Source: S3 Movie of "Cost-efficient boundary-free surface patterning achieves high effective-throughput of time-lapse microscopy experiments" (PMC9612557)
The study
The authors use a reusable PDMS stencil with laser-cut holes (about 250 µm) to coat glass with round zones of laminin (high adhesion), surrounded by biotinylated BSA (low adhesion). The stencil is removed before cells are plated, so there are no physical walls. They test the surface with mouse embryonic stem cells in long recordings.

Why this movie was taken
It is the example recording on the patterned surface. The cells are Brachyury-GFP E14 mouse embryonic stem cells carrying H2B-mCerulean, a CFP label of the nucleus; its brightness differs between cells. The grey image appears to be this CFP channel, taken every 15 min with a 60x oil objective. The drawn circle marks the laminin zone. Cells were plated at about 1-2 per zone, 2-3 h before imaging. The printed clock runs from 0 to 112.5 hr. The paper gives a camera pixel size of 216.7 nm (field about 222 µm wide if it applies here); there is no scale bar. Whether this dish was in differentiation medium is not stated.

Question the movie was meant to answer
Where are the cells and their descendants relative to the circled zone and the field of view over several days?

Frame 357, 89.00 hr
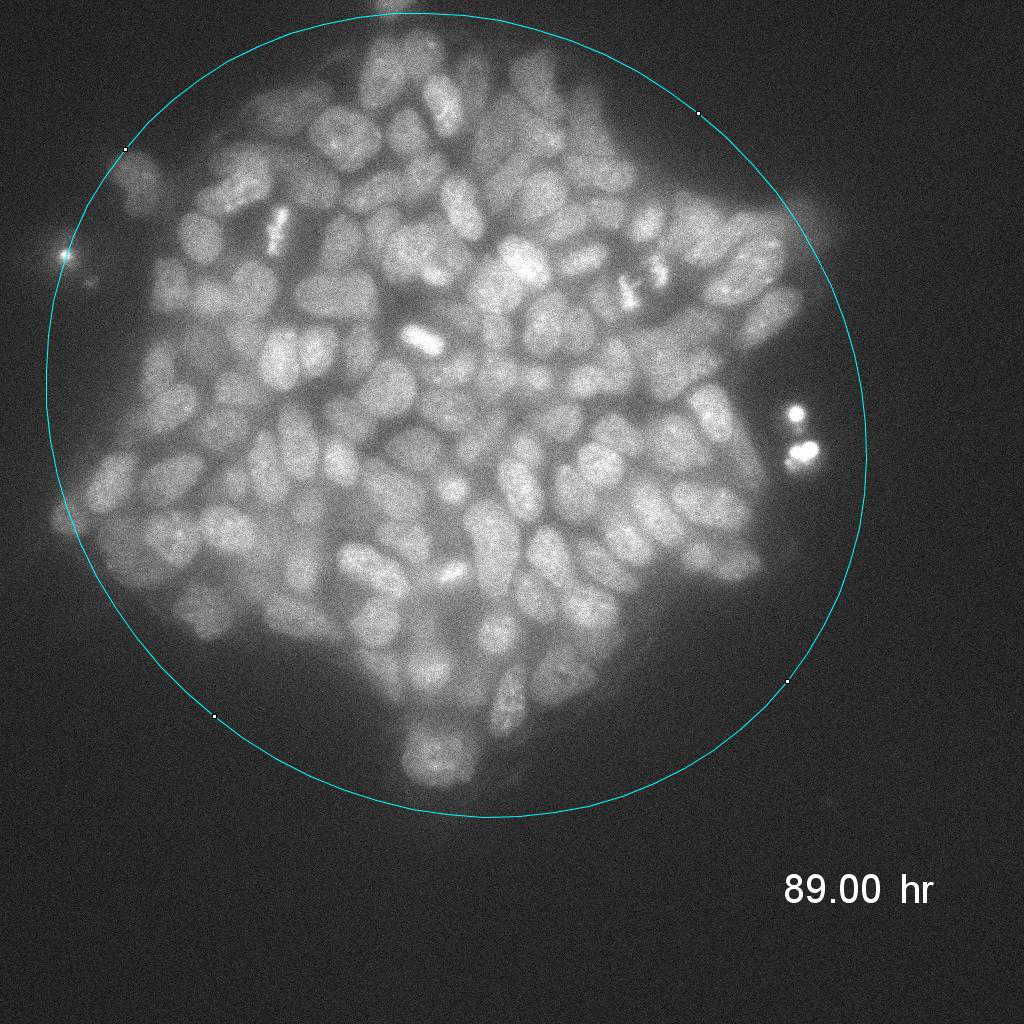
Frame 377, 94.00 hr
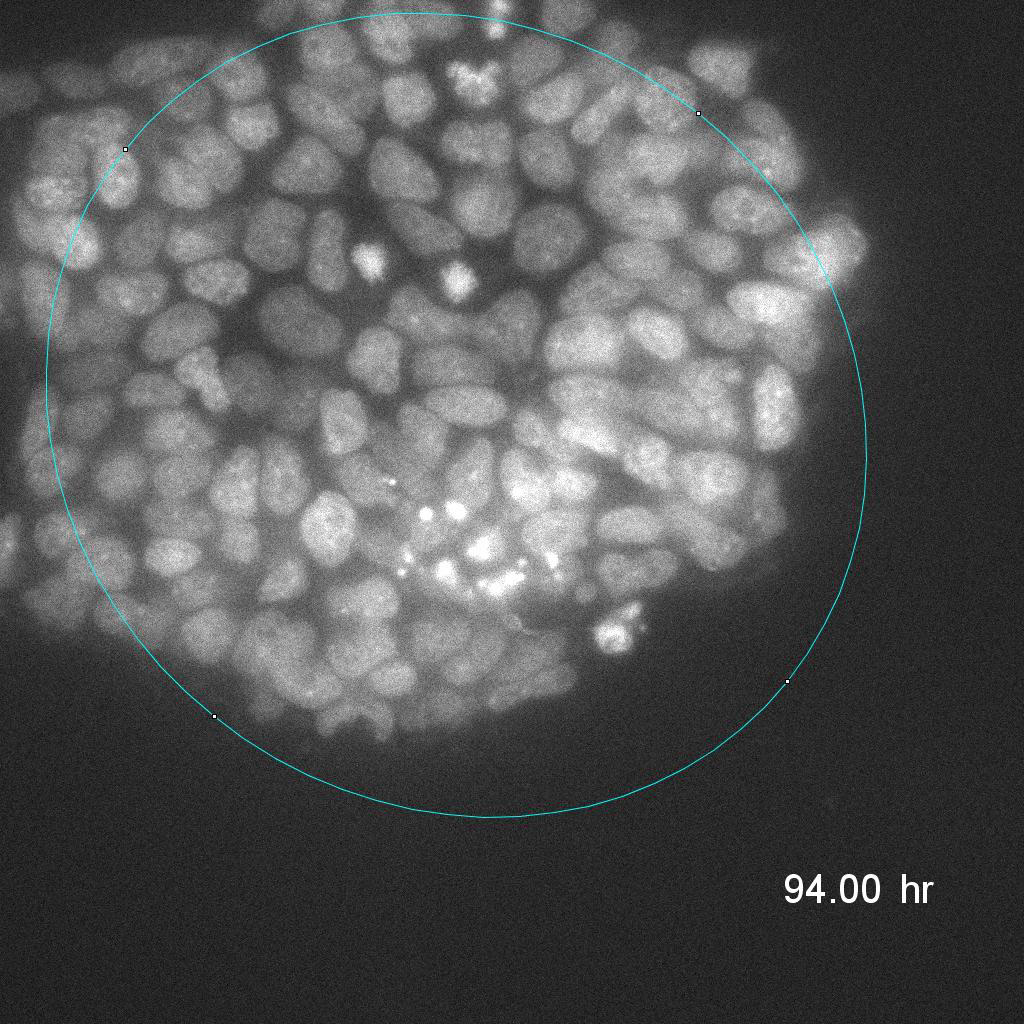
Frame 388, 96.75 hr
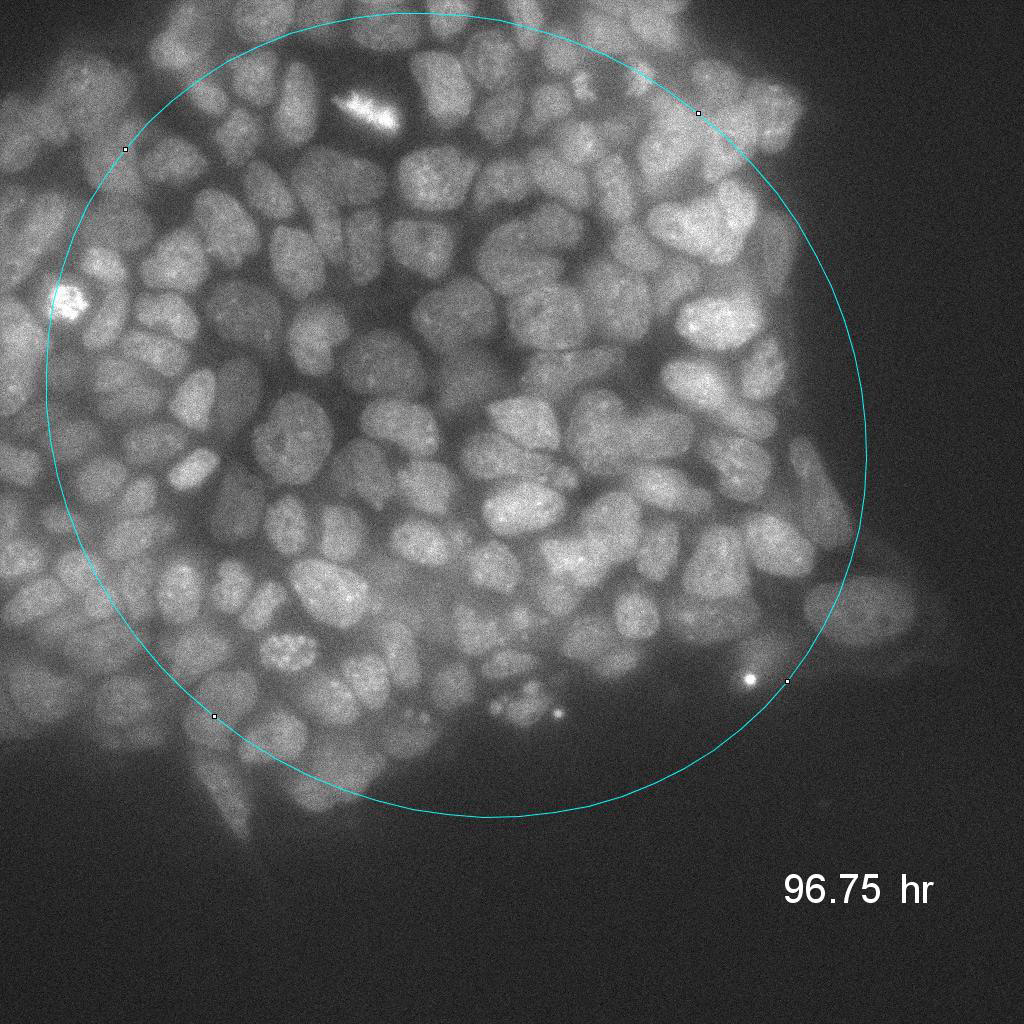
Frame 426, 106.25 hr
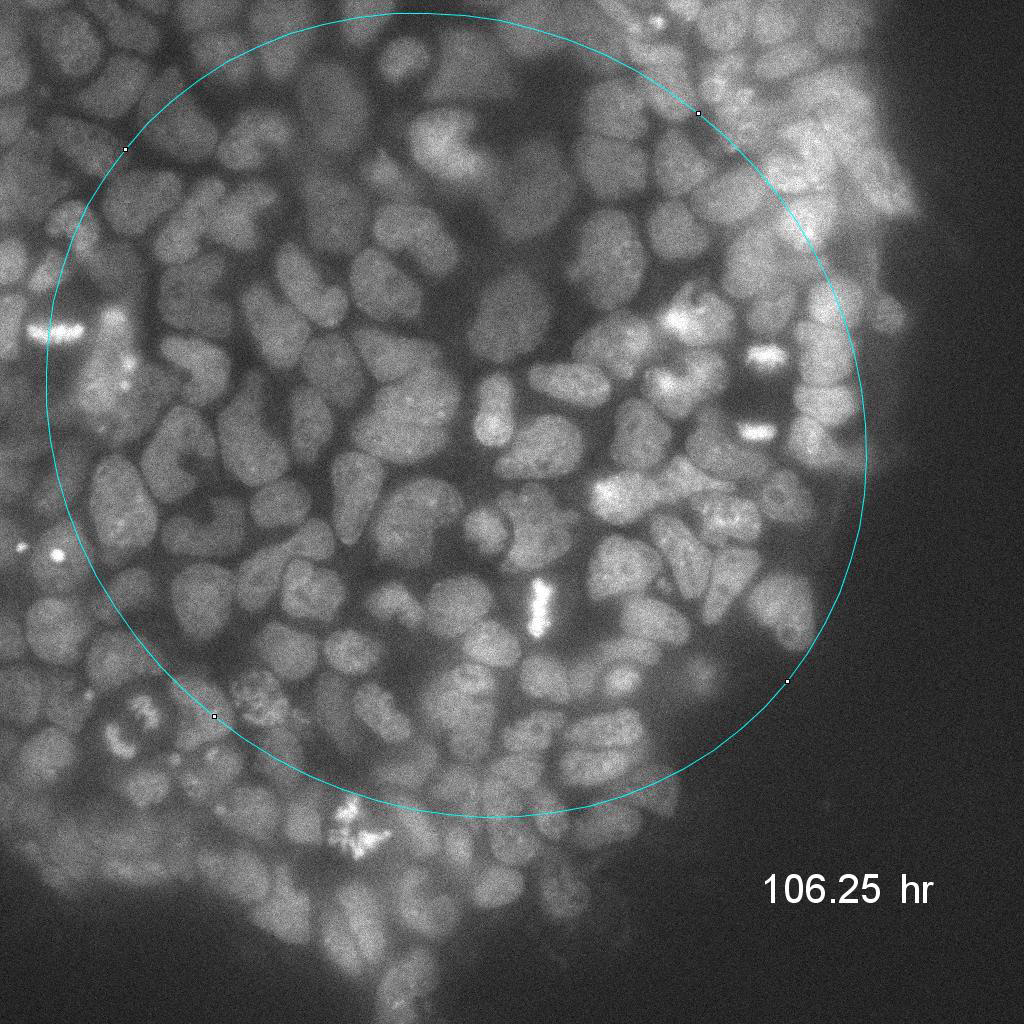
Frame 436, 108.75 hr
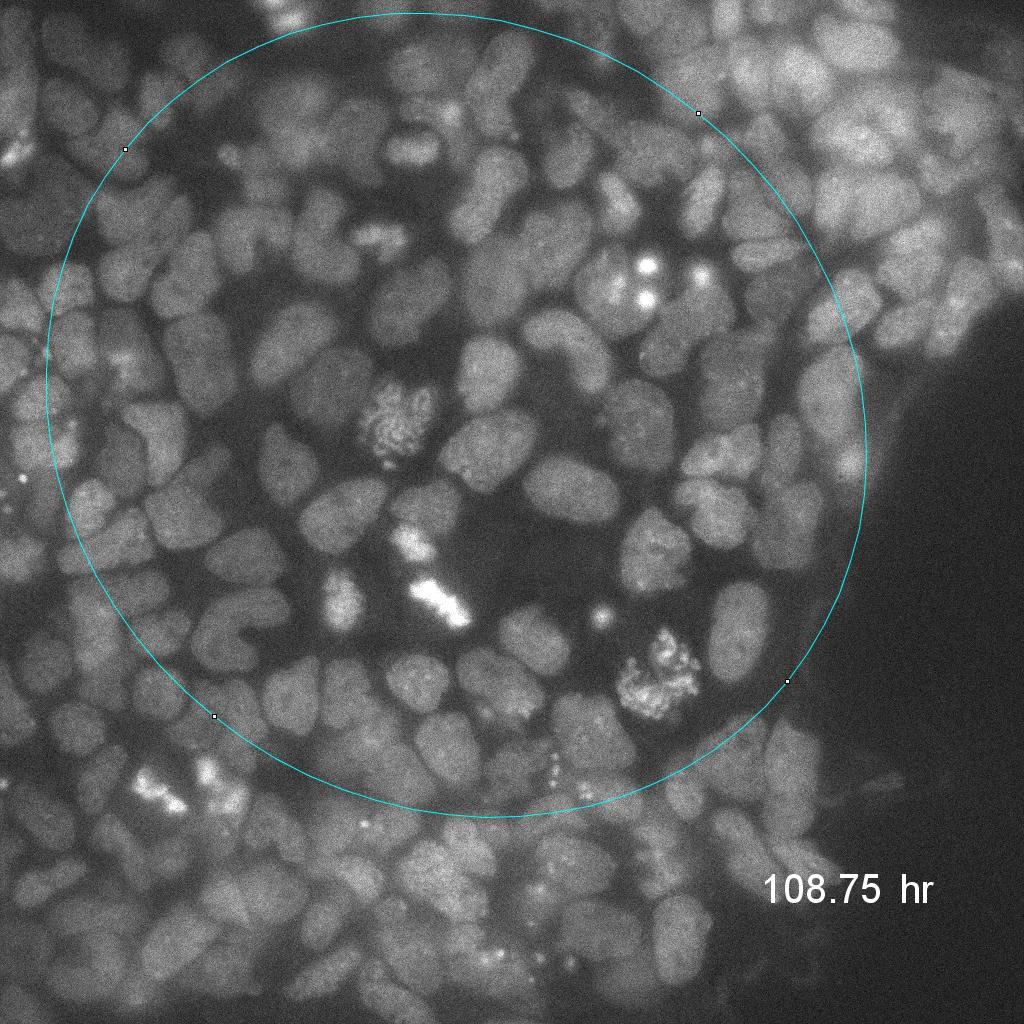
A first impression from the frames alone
Cells cover nominal BSA while part of the laminin stays empty for about 12 h. Seen: by 93-94 hr a connected band of nuclei lies outside the circle on one side, yet a crescent inside it on the opposite side is empty and is still partly bare at 106 hr. Established expectation: with strong adhesion inside and weak adhesion outside, free laminin should fill first. Inference: the drawn circle may be displaced from or smaller than the real coating, cells may have altered the BSA where they lived longest, or sheet tension and density may outweigh substrate preference at this stage. The late escape cannot be read as true crossing until this is settled.

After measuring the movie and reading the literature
Colony leaves its patch before filling it
In one recorded stem-cell colony, cells spread past the drawn edge of their sticky patch on some sides while about an eighth of the patch on another side was still empty, for about seven hours.

The first reader saw something real, in one colony. At 93 h the colony covers about 2,700 um2 outside the drawn circle while about 3,200 um2, 13% of the zone, is bare inside it at lower right. This holds at 5 of 5 threshold settings. Two of two static specks rule out a stage jump, and no dim nuclei lie in the crescent core. Duration was overstated: bare area is 4% by 99.5 h and 2% by 106 h, so the clear overlap lasts about 7 h. The 106 h value depends strongly on threshold.

What decides this cannot be tested here. There is no coating image of this zone, no matrix stain, no force or height measurement, and I ran no null for ordinary edge retraction.

The margin is not simply slow. In about 4 of 10 bare sectors it had come close to the circle and withdrew: at 270 deg from 3-4 um at 88-89 h to 19 um at 93 h. Half of the ground bare at 93 h had been covered before, and the colony rounded up as it grew. I favour a cohesive colony that advances and withdraws as it grows and crosses a weak adhesion step at about day 4. The expectation that free laminin fills first suits independent cells better.

Several measurements count against a stronger story. Cells at 290 deg had withdrawn in the same way by 80 h; 30 deg crossed as early as 89 h; nuclear counts are too noisy to prove a crowding peak; and flow polarity is low. At 300-310 deg the edge stayed 20-28 um inside for most of 80-94 h, as it would at a real coating edge.

Circle placement therefore stays open. The circle looks hand-drawn, about 178 um across against a nominal 250 um, and a shift of about 20 um fits the 93 h colony better. Only about 5 of 36 angles test it before release. Conditioning by founders is poorly supported: the founder sector, occupied 26-90 h, crossed with briefly occupied sectors.

The paper says cells expanded once the area was filled, at about 90 h; here sustained escape began at 80-87% coverage. Its own Fig 3, with a fluorescent boundary, shows overrun beside bare laminin in 2 of 12 zones, so a misplaced circle is not needed in general. The effect is in print as pictures but not described. It is a small caveat to 'filled, then expanded', not a discovery.

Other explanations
1) Circle misplaced or undersized as main cause (0.3).
For: four handle dots suggest a manual ROI (inference). It is 186 x 170 um against nominal 250 um, and a 250 um zone would not fit a 222 um field. Shifting it about 9 um left and 17 um up raises overlap with the 93 h colony from 0.785 to 0.894, though the shift is fitted to the colony itself. The edge plateaus at 300-310 deg.
Against: before 88 h the 4-frame sustained edge passes the circle by more than 5 um at 1 of 36 angles. This is weak, since 30 of 36 angles were still more than 5 um short; only about 5 test the circle. Cells reached the circle at 260-270 deg at 86-89 h, outside a shifted one (inference). In Fig 1B the 250 um arrow seems to span a dark rim round a smaller opening, so 180 um could be right.
Missing test: the 405 image of this zone.

2) Founders conditioned the BSA (0.1).
For: occupancy before 90 h against crossing time, Spearman -0.51 over 29 angles, lowest of 36 rotations.
Against: three other rotations give -0.50. The founder sector, occupied 26-90 h, crossed with sectors occupied under 10 h; 20-50 deg, occupied 0.5-5 h, crossed at 89-93 h. Missing test: matrix stain.

3) Patchy laminin (0.05). Half the crescent was used earlier and nearly all later.

4) Stage shift, threshold or dim nuclei (under 0.03): checks.

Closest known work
Nearest, PMC9612557 (the source; opened in full): same cells, surface and movie. It reports expansion after filling, and its Fig 3 shows overrun with bare laminin without saying so. Left as new: only the measured coverage (80-87%) at which escape begins in one zone, and the withdrawal of part of the margin.

PMC8759655 (opened, passages): cells at the boundary of an adhesive area extend pseudopods outside, cannot adhere, retract and move along it; it says some other coatings do not fully inhibit adhesion. Same: boundary behaviour and imperfect blockers. Differs: single cells; no crowded colony leaving free adhesive area in the passages read.

PMC8353268 (opened, passages): review of micropatterning, stencils and passivation; no such event in the passages read.

PMC11378474 (abstract only): compressive stress when crowded epithelial monolayers wet or de-wet. A conceptual lead, not a test.

PMC11626805 (abstract only): stencils removed to allow colony growth and migration.

Seven searches, titles and abstracts only, found no report of this sequence; that is weak evidence of absence.

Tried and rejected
- Stage shift: rejected by 2 static specks. Bright debris at upper left moves with the colony from about frame 369, so it is not a fiducial.
- Dim nuclei in the crescent: none found; the same filter gives ten times the SD in the colony.
- Founder-side conditioning: negative correlation, not distinctive under rotation, contradicted by sector timing.
- Crowding peak at 92 h as a trigger: withdrawn as a firm claim, because counts vary by about 10% between nearby frames.
- Withdrawal as a prelude to escape: not established; 30 deg crossed at 89 h and 290 deg had withdrawn earlier, by 80 h.
- Tool failures: phase correlation first failed and the first combined analysis printed nothing; rerun in checks.
- Outside areas after the colony meets the frame are lower bounds.

